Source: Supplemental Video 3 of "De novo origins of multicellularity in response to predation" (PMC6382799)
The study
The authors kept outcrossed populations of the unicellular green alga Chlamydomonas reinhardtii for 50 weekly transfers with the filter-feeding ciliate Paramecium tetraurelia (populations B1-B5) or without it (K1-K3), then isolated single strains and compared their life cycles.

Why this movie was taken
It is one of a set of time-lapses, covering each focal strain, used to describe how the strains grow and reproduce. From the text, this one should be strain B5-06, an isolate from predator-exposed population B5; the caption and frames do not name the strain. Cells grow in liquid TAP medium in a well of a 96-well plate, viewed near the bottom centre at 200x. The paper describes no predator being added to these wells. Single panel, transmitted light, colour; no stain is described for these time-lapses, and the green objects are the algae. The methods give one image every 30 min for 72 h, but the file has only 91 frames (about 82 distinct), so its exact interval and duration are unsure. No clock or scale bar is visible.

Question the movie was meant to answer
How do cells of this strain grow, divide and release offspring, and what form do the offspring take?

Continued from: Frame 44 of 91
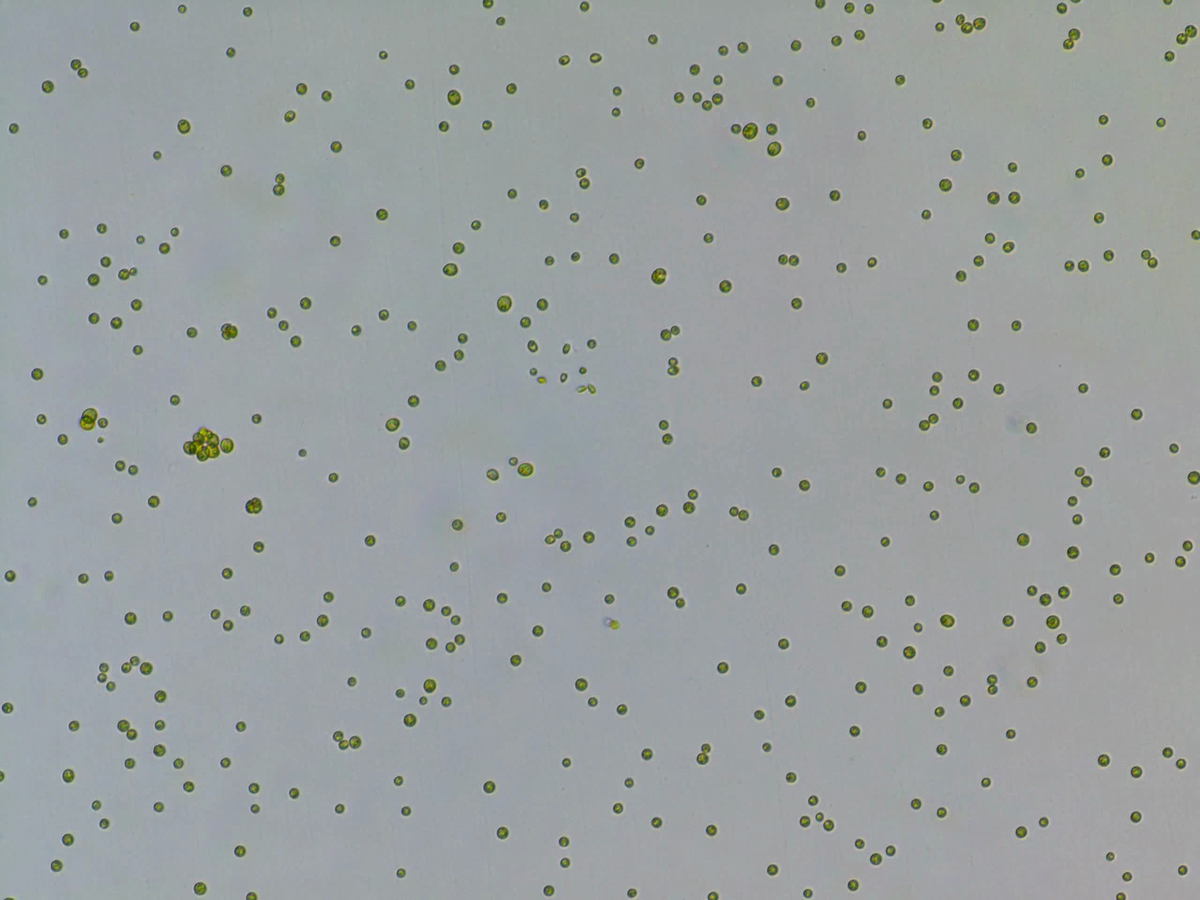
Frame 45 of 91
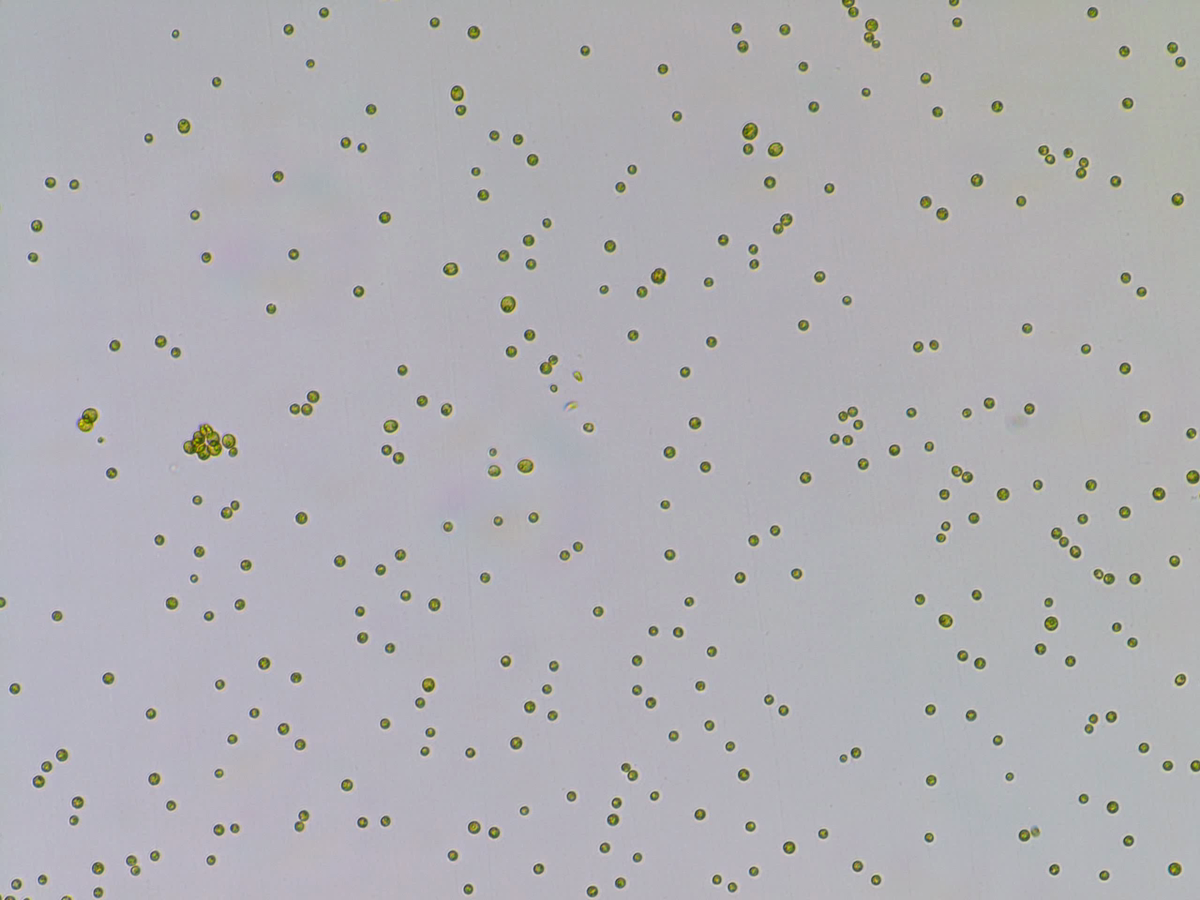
Both stragglers beside the rosette have left their sites, probably by hatching. The upper one had become lobed and the lower one had about four lobes; now neither is there, and only a few small singles lie near the lower site. That fits daughters swimming off soon after the mother wall opened, though the release itself falls between frames and whole clusters could have come loose.

The daughters of the central clusters have also mostly dispersed, leaving a few small cells and two pale, narrow ones nearby. One of the pale cells is smeared and doubled by movement during exposure, so it is probably a live daughter tilted or swimming rather than a dying one.

Nearly all small cells have changed places, while about a quarter of the largest cells hold position. This size difference suggests that growing cells settle, perhaps losing flagellar motility as they near division, though weight or adhesion could also hold them.

The rosette keeps its core of about eight or nine cells. A small cell now touches its edge, probably another visitor, as no rosette cell is seen producing it.

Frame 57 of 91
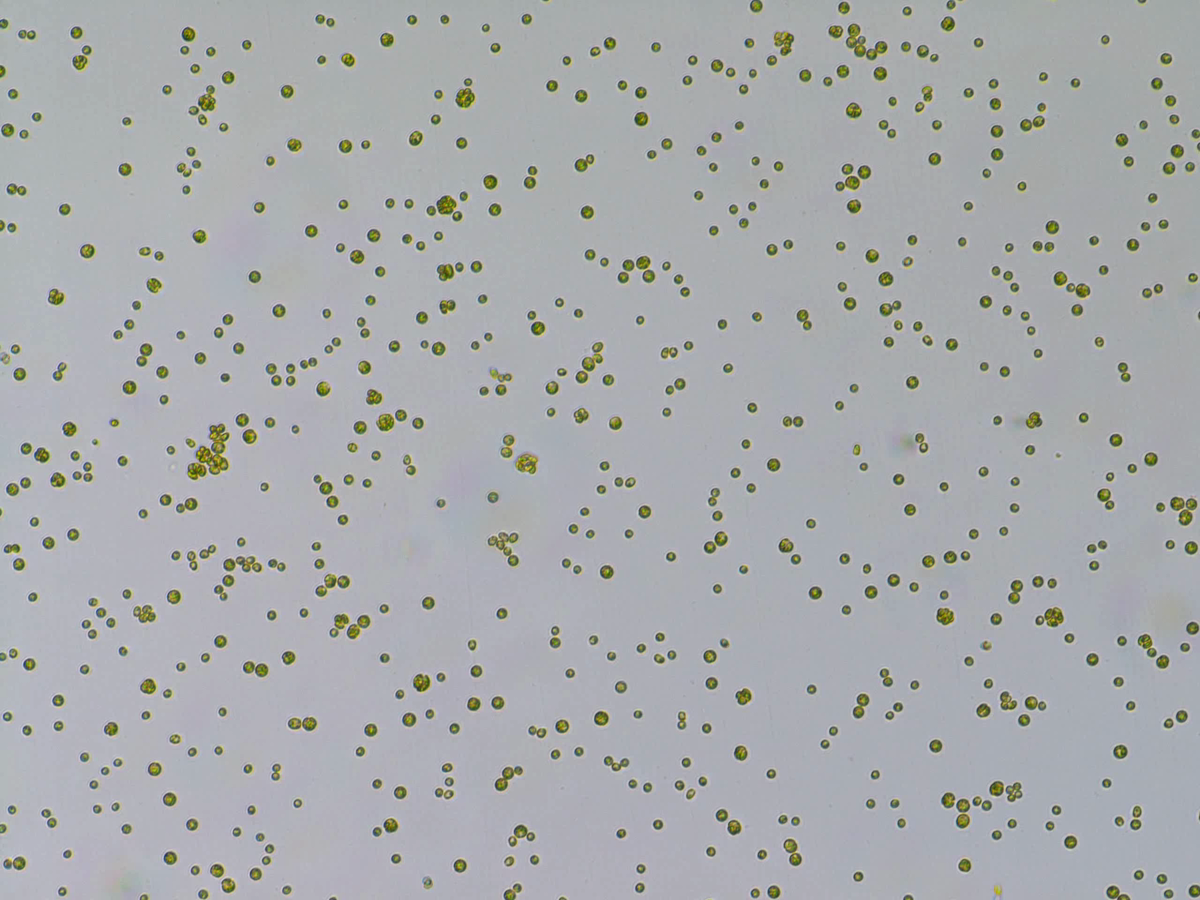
A third wave of growth and multiple fission is under way, after many cells left the floor. Numbers fell by about a third, from roughly 320 to 210, then climbed to nearly 700. The dip was probably motile cells swimming up, since death would leave remains; hatching alone cannot explain the recovery, because many arrivals were already large and probably sank or swam in before dividing. Small cells then multiplied beside intact mothers, often in loose groups of four to eight, as expected just after hatching.

Several large cells that held their places, including those above the rosette's level and toward the lower right, became lobed in place, supporting my link between settling and approaching division. The far-left pair also cleaved into two clusters, which opened into scattered small cells.

The rosette's members enlarged and became lobed, then the group stretched, shrank and became irregular with smaller cells. Its members probably divided and shed some offspring, so its cohesion is long-lasting but leaky; arriving neighbours blur its cell count.

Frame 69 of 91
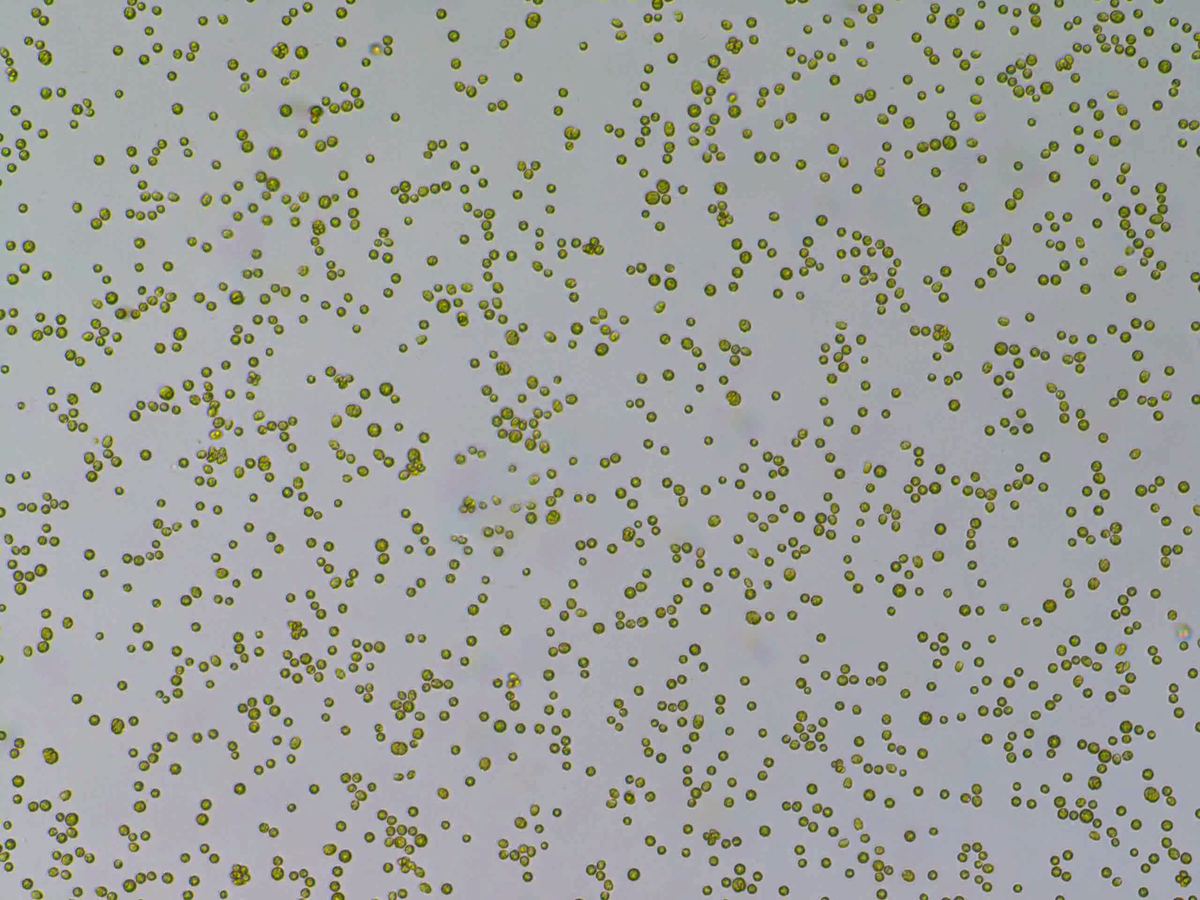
The third wave of multiple fission has finished, and nearly all of its offspring are now free single cells. The count more than doubled, from about 700 to a peak near 1,600, then eased to about 1,450 as large and lobed mothers became scarce, so the supply of dividing cells was probably used up. Toward the lower right, two lobed clusters loosened into bunches of bulging small cells and then disappeared among scattered singles, the same order as the earlier hatchings. Swimmers from elsewhere must have added to the total.

The largest cells lost their hold on the floor as the field filled. Some still kept their places early in this interval, but by its last steps practically none did. Stirring by many swimmers, crowding or a new current could each dislodge them.

The rosette stayed bunched at first, then came apart within a step, leaving about four elongated cells at the site, and it can no longer be identified. Its cells had stayed together through a whole growth phase and divided in place, so this was delayed separation lasting about one generation rather than a permanent colony.

The new singles have become slightly larger, as expected of daughters starting growth. Some are oval, perhaps flagellated cells lying on their sides.

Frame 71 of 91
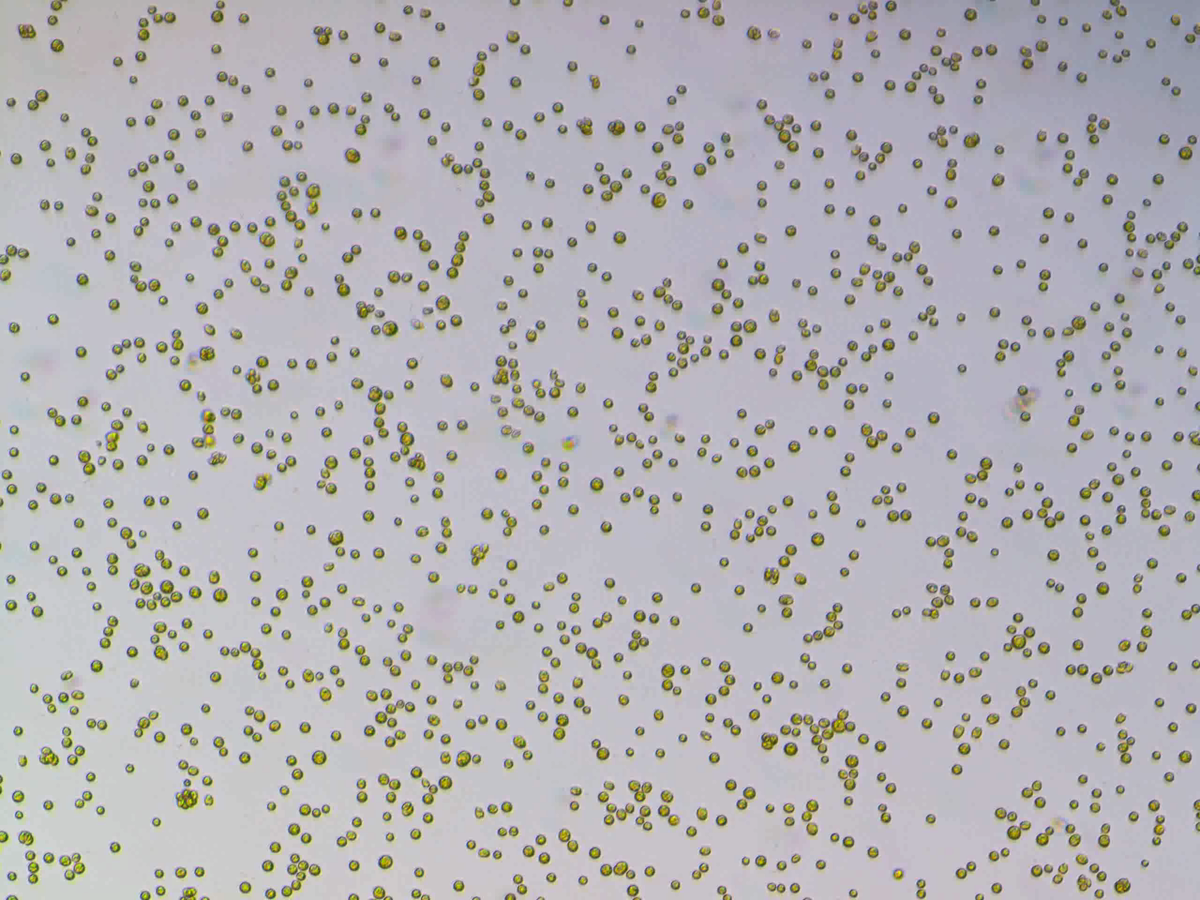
The population is in a quiet stretch after the third wave of multiple fission, with most cells free and single and no new burst of daughters. The count falls by roughly a sixth over these two steps, probably as cells leave the floor, and large or lobed mothers are few. The small cells show no clear further enlargement, so a fourth round of growth is at most just starting. A few compact clusters remain, including one toward the lower left, but none is seen opening.

Nearly all cells, including many of the larger ones, are rearranged at each step. Freshly released daughters are probably swimming and resettling, which fits motile single offspring. A jolt or current in the well could also scatter unattached cells, so this mixing is not proof of swimming by each one. The larger cells still show none of the hold on the floor they had in the earlier rounds. The darker outlines come with a lighting change and need not reflect altered pigment.

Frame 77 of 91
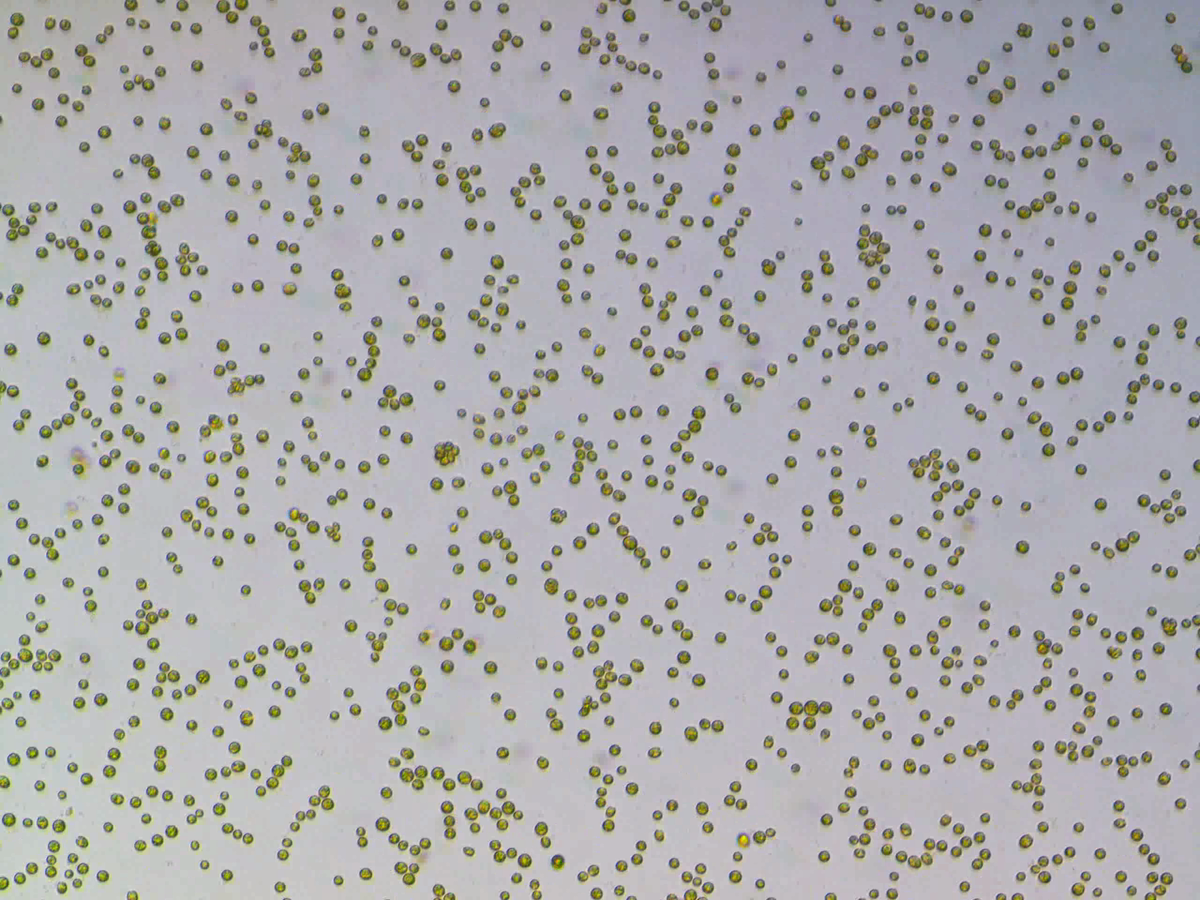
The free single cells are probably growing again, in the gap between division waves. They look slightly larger and more even in size, while their number stays near its earlier level and lobed mothers remain rare, so the population is adding cell mass rather than daughters. In Chlamydomonas, this growth phase sets how many divisions follow. Nearly all cells still change places at each step, so growth has not yet settled them.

The compact cluster from the lower left appears to stay whole while shifting in uneven steps toward the left-centre, where about eight cells can be made out. It is recognised only by its shape and a plausible path, but cells merely lying in contact should have scattered as their neighbours did, so a wall or matrix probably binds them. Flagella could be moving it, though a current would do the same. It may be a late hatcher or longer-lasting retention; its daughters have not been released.

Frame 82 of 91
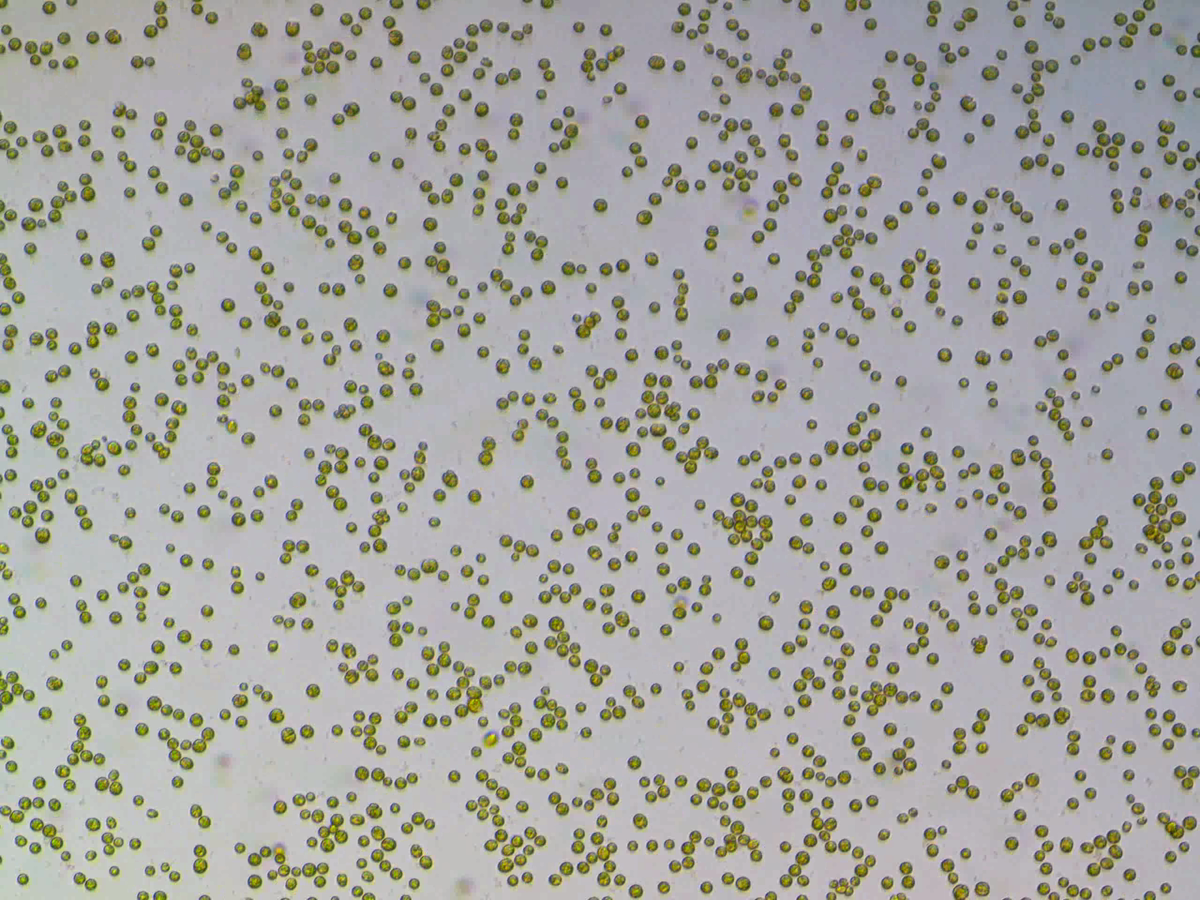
The free single cells are still growing between division waves, and more of them are gathering on the well floor. Many are visibly larger than before, with sizes now more mixed, while lobed mothers stay scarce and no burst of small daughters appears. Cell number seems to dip slightly and then rise above its earlier level. Because many of the extra cells are already mid-sized, the rise probably comes from growing cells sinking or swimming in from the medium rather than from hatching in view.

Nearly all cells still change places at each step, so even the larger ones are not yet anchored as the earlier pre-division cells were.

The cluster of about eight can no longer be followed, so its fate is unknown. The loose groups now toward the right-centre and right edge contain cells of unequal size. Sisters from one multiple fission should be similar, so these are more likely neighbours that met by crowding or weak adhesion than retained daughters.

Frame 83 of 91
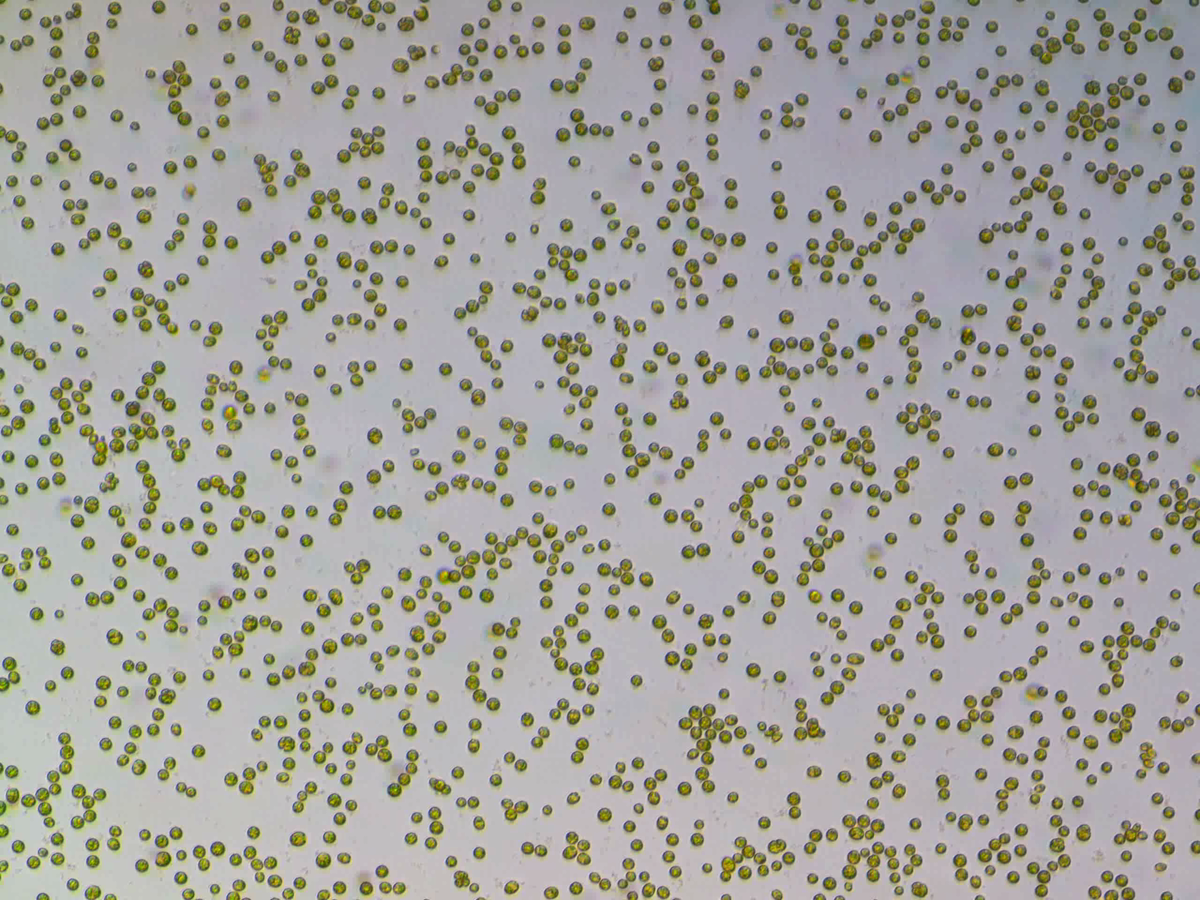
The cells are still mostly growing as free singles, and no new wave of daughters has begun. Their number is about the same or slightly higher, and sizes remain mixed, from small cells probably early in growth to a few large, dark ones that may be nearing division. A handful look notched or split by a furrow toward the upper right and right-centre. These may be the first mothers of a fourth round, but similar shapes were already present one step earlier, and two touching cells could look alike, so this is not yet a clear onset.

Nearly all cells have again changed neighbours, and the loose groups at the right-centre and right edge cannot be matched to any group now. That supports temporary contact rather than retained sisters. The new short chains and rosette-like groups also mix cells of unequal size, so crowding or weak adhesion probably explains them too. Swimming or a current could drive the reshuffling.

